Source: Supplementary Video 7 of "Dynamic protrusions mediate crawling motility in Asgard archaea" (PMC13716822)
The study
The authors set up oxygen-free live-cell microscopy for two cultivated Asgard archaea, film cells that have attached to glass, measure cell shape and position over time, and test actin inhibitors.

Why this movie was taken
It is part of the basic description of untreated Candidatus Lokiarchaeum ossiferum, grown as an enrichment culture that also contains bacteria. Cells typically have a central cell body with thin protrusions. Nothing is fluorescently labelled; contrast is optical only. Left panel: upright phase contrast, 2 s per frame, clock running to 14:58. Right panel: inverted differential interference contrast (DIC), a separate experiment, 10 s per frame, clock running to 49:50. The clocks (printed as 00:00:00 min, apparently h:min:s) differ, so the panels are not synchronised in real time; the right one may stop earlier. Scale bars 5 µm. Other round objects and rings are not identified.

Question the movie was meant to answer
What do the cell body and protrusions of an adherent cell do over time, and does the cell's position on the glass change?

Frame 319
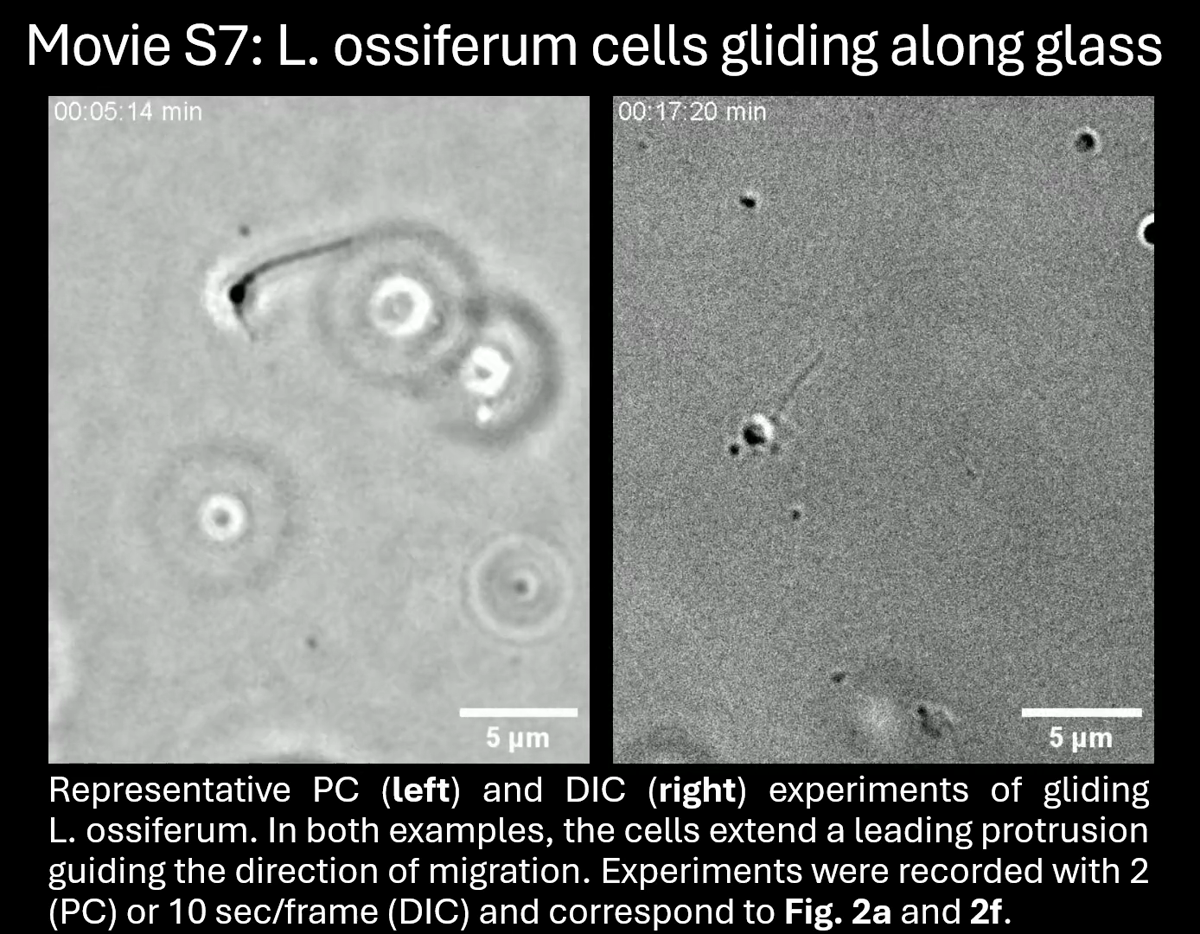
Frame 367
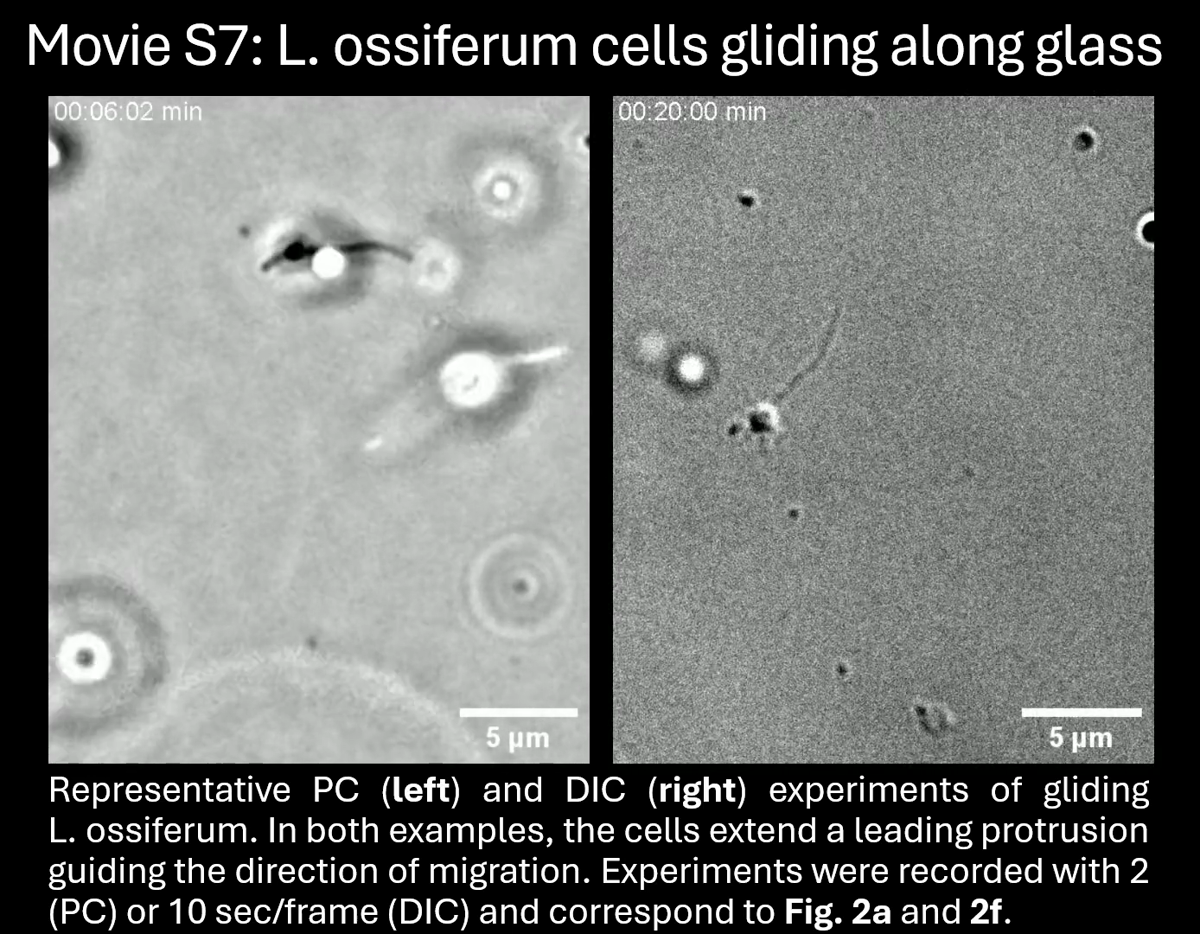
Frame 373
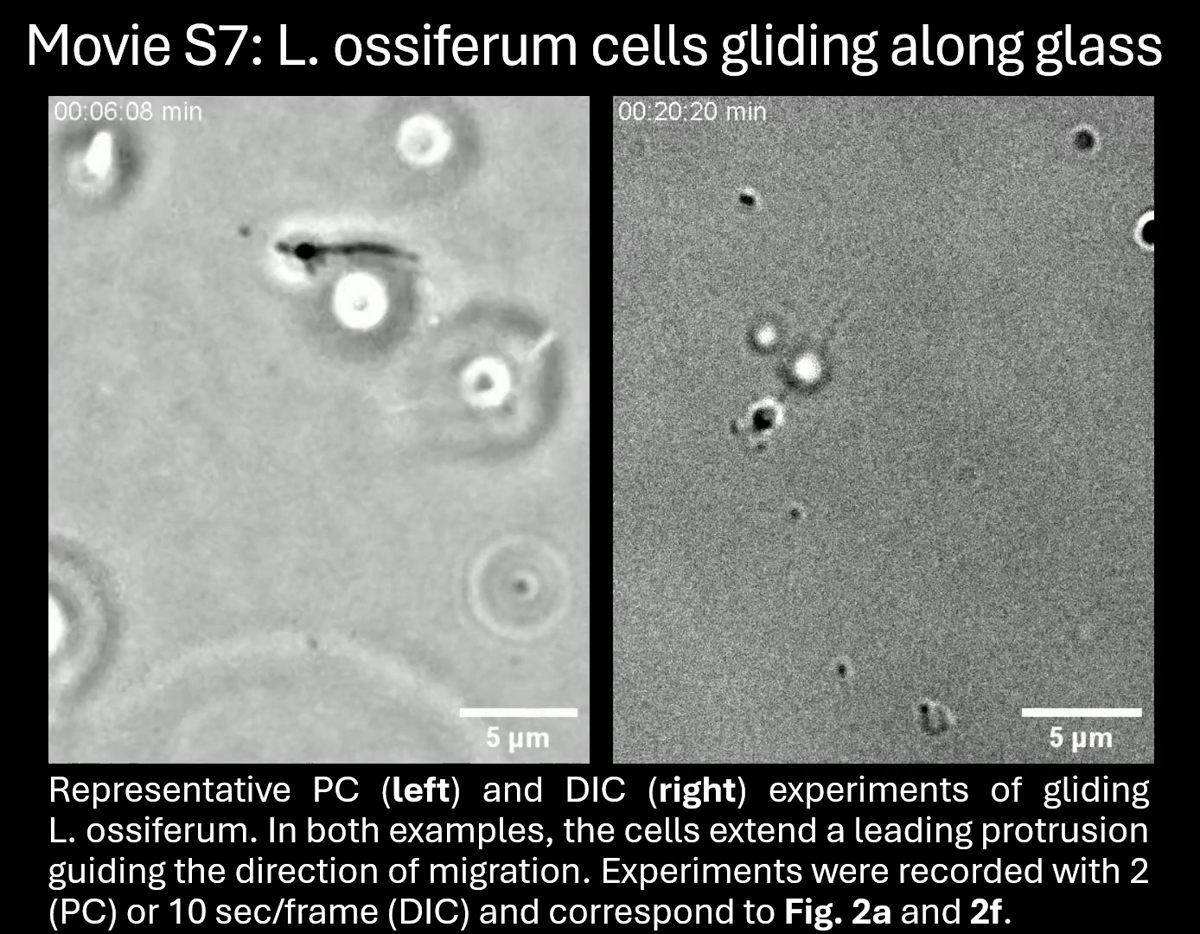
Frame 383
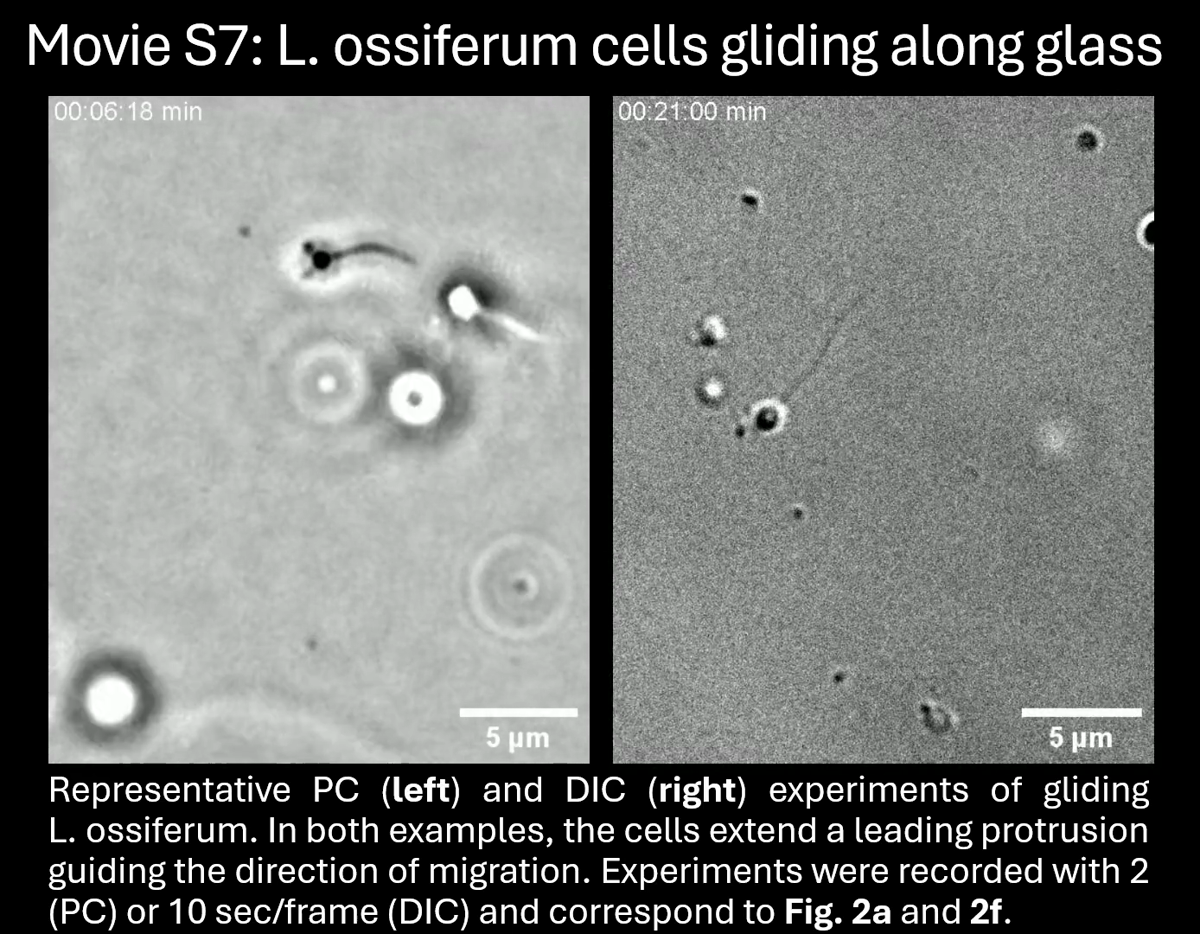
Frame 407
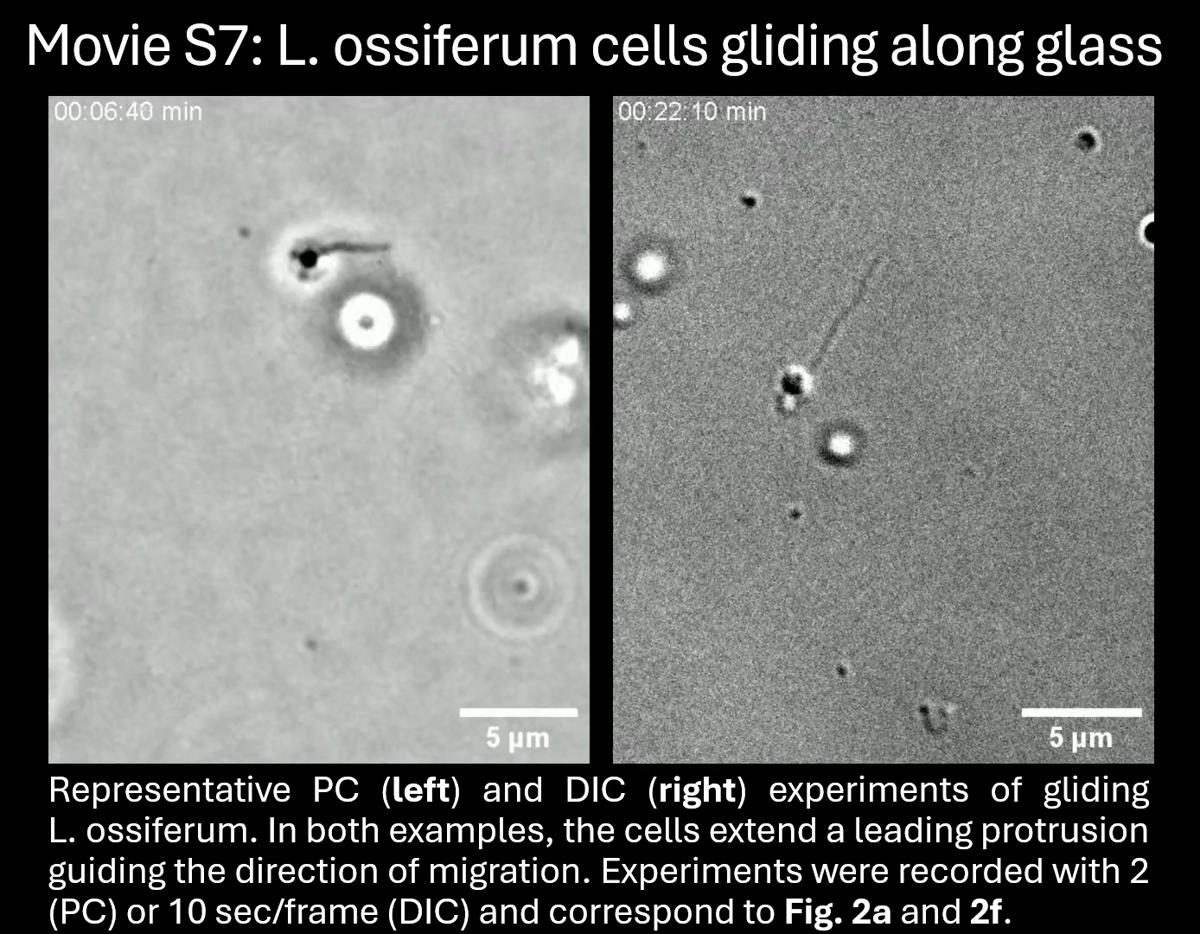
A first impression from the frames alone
Sudden body snaps that coincide with loss of a rear or side hold suggest stored tension. Seen: after a 10 s standstill the phase-contrast body moves about 1.8 µm within one 2 s interval as the rear tip comes forward, with no particle nearby. At 11:34-11:36 the rear tip recoils about 2.4 µm. At 14:32-14:38 the body lurches about 2.3 µm, and the DIC body jumps about 3 µm as its rear arm vanishes. These steps are far faster than the usual 0.05-0.1 µm/s glide. Inference: the cell builds tension between front and rear adhesions and moves when one yields, a stick-slip cycle. Force generation and adhesion failure would then be separate rate-limiting steps.

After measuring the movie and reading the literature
Archaeal cell jumps when its rear arm detaches
In one crawling Asgard archaeon, three rear-arm detachments in 15 minutes came with a quick forward move of the cell body, 1.8 µm in 2 seconds in the clearest case, a behaviour that the source paper and its published reviews already describe.

First, what could not be tested: no force was measured, no arm was cut, 2 s sampling cannot separate elastic recoil from fast active shortening, and the swinholide movie gave no usable control. I did not count arm losses without a jump.

The phase-contrast cell mostly creeps: 449 two-second steps with a median of 0.11 µm. The best event, 4:38-4:40, is real. For 12 s the body hardly moves (0.02-0.07 µm per step), the rear tip stays put and the rear arm is straight. One frame later the rear tip has moved about 2.5 µm, the rear arm is hooked, the front arm is 1.0 µm shorter and the body is 1.82 µm forward. No object touches it; dust and clock are steady, so collision, drift and splicing do not explain it.

The other listed events are weaker. At 11:34 the rear arm collapses but the body moves only 0.65 µm, other arms still holding. At 14:32 the body covers 2.1 µm in three similar steps beside a large floating object. The DIC jump is about 3 µm within 10 s; contrast inverts, suggesting lift-off. A release at 5:04 was missed. That makes three clean rear-tip releases in one cell in 15 min. Of eight steps above 0.65 µm, two are clean releases, three are the 14:32 move, two have a distorted outline and one was not inspected.

One further cell, in Supplementary Video 6, does the same: 2.33 µm in one step as its rear arm lets go, though a faint particle is near the tip. Three M. peptidophilum tracks gave no such event.

Tension held between adhesions and released when the rear fails is the best reading for these few events, but it remains an inference. A stick-slip cycle with separate rate-limiting steps is not supported: releases are few and large steps supply at most 11% of path length.

The idea is already in print. The text describes sudden displacement through detachment and pulling, with front protrusions like adhesive springs. A reviewer describes rear detachment and springs under tension, and the authors agree. Figures were not available to view. What remains is small: sizes and timing for one cell, and that a cell labelled gliding also snaps. Transient body shrinkage with darkening of both arms occurs together in one of four events and may be lift-off.

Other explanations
1. Collision with floating objects: not the cause at 4:38 (none in contact), unlikely at 11:34 (object several µm away); possible at 14:32, at the 5:10-5:14 excursion and in Video 6 (faint particle near the rear tip). About 15% overall, 40% at 14:32.
2. Rapid active shortening of the front arm instead of elastic recoil: not excluded at 2 s sampling. For it: the front arm shortens 1.0 µm. Against: the freed rear arm hooks and keeps near its length (2.83 to 2.66 µm), as if passively dragged. About 20%.
3. Thermal motion of a loosely held cell: contradicted at 4:38 by 0.02-0.07 µm steps beforehand. Below 3% there; not excluded after release.
4. Dropped or spliced frames, stage drift: contradicted by continuous clock and fixed dust. Below 2%.
5. Lift-off from the glass changing focus and apparent body size: likely at DIC 46:10 (contrast inversion); about 50% for the body shrinkage at 4:38.

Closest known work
PMC13716822 (source; opened, checks, with peer review) is the nearest and the only paper opened: same organism, same events, same spring-under-tension reading. What is left as new is one cell's step sizes and timing, and that a cell labelled gliding also snaps. Not opened, seen only as search openings: PMC11178785 (Sulfolobus pilus-retraction twitching), archaeal surface motion by retraction but of pili; PMC5385500 (Pseudomonas type IV pili motility model), a different machine; PMC9834061 (L. ossiferum actin and architecture), same organism, motility not mentioned in the opening; PMC12931262 (stick-slip lipid vesicles), magnetically driven vesicles.

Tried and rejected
Swinholide movie as a low-tension control: bodies wobble and large steps could not be separated from passing objects or tracker errors, so it neither supports nor refutes. Skeleton arm tracing picked up halo branches and was replaced by ridge tracing, usable at 4:38, 5:04 and 11:34 but erratic at 14:32. The 1.3 µm step at frame 317 rests on a distorted body outline and is not counted as a snap. Tracker jumps of 11.65 µm in Video 6 are an identity swap, and 2-5 µm in M. peptidophilum are unverified. One multi-cell tracking attempt returned nothing. Literature searches found no closer case than the source paper.

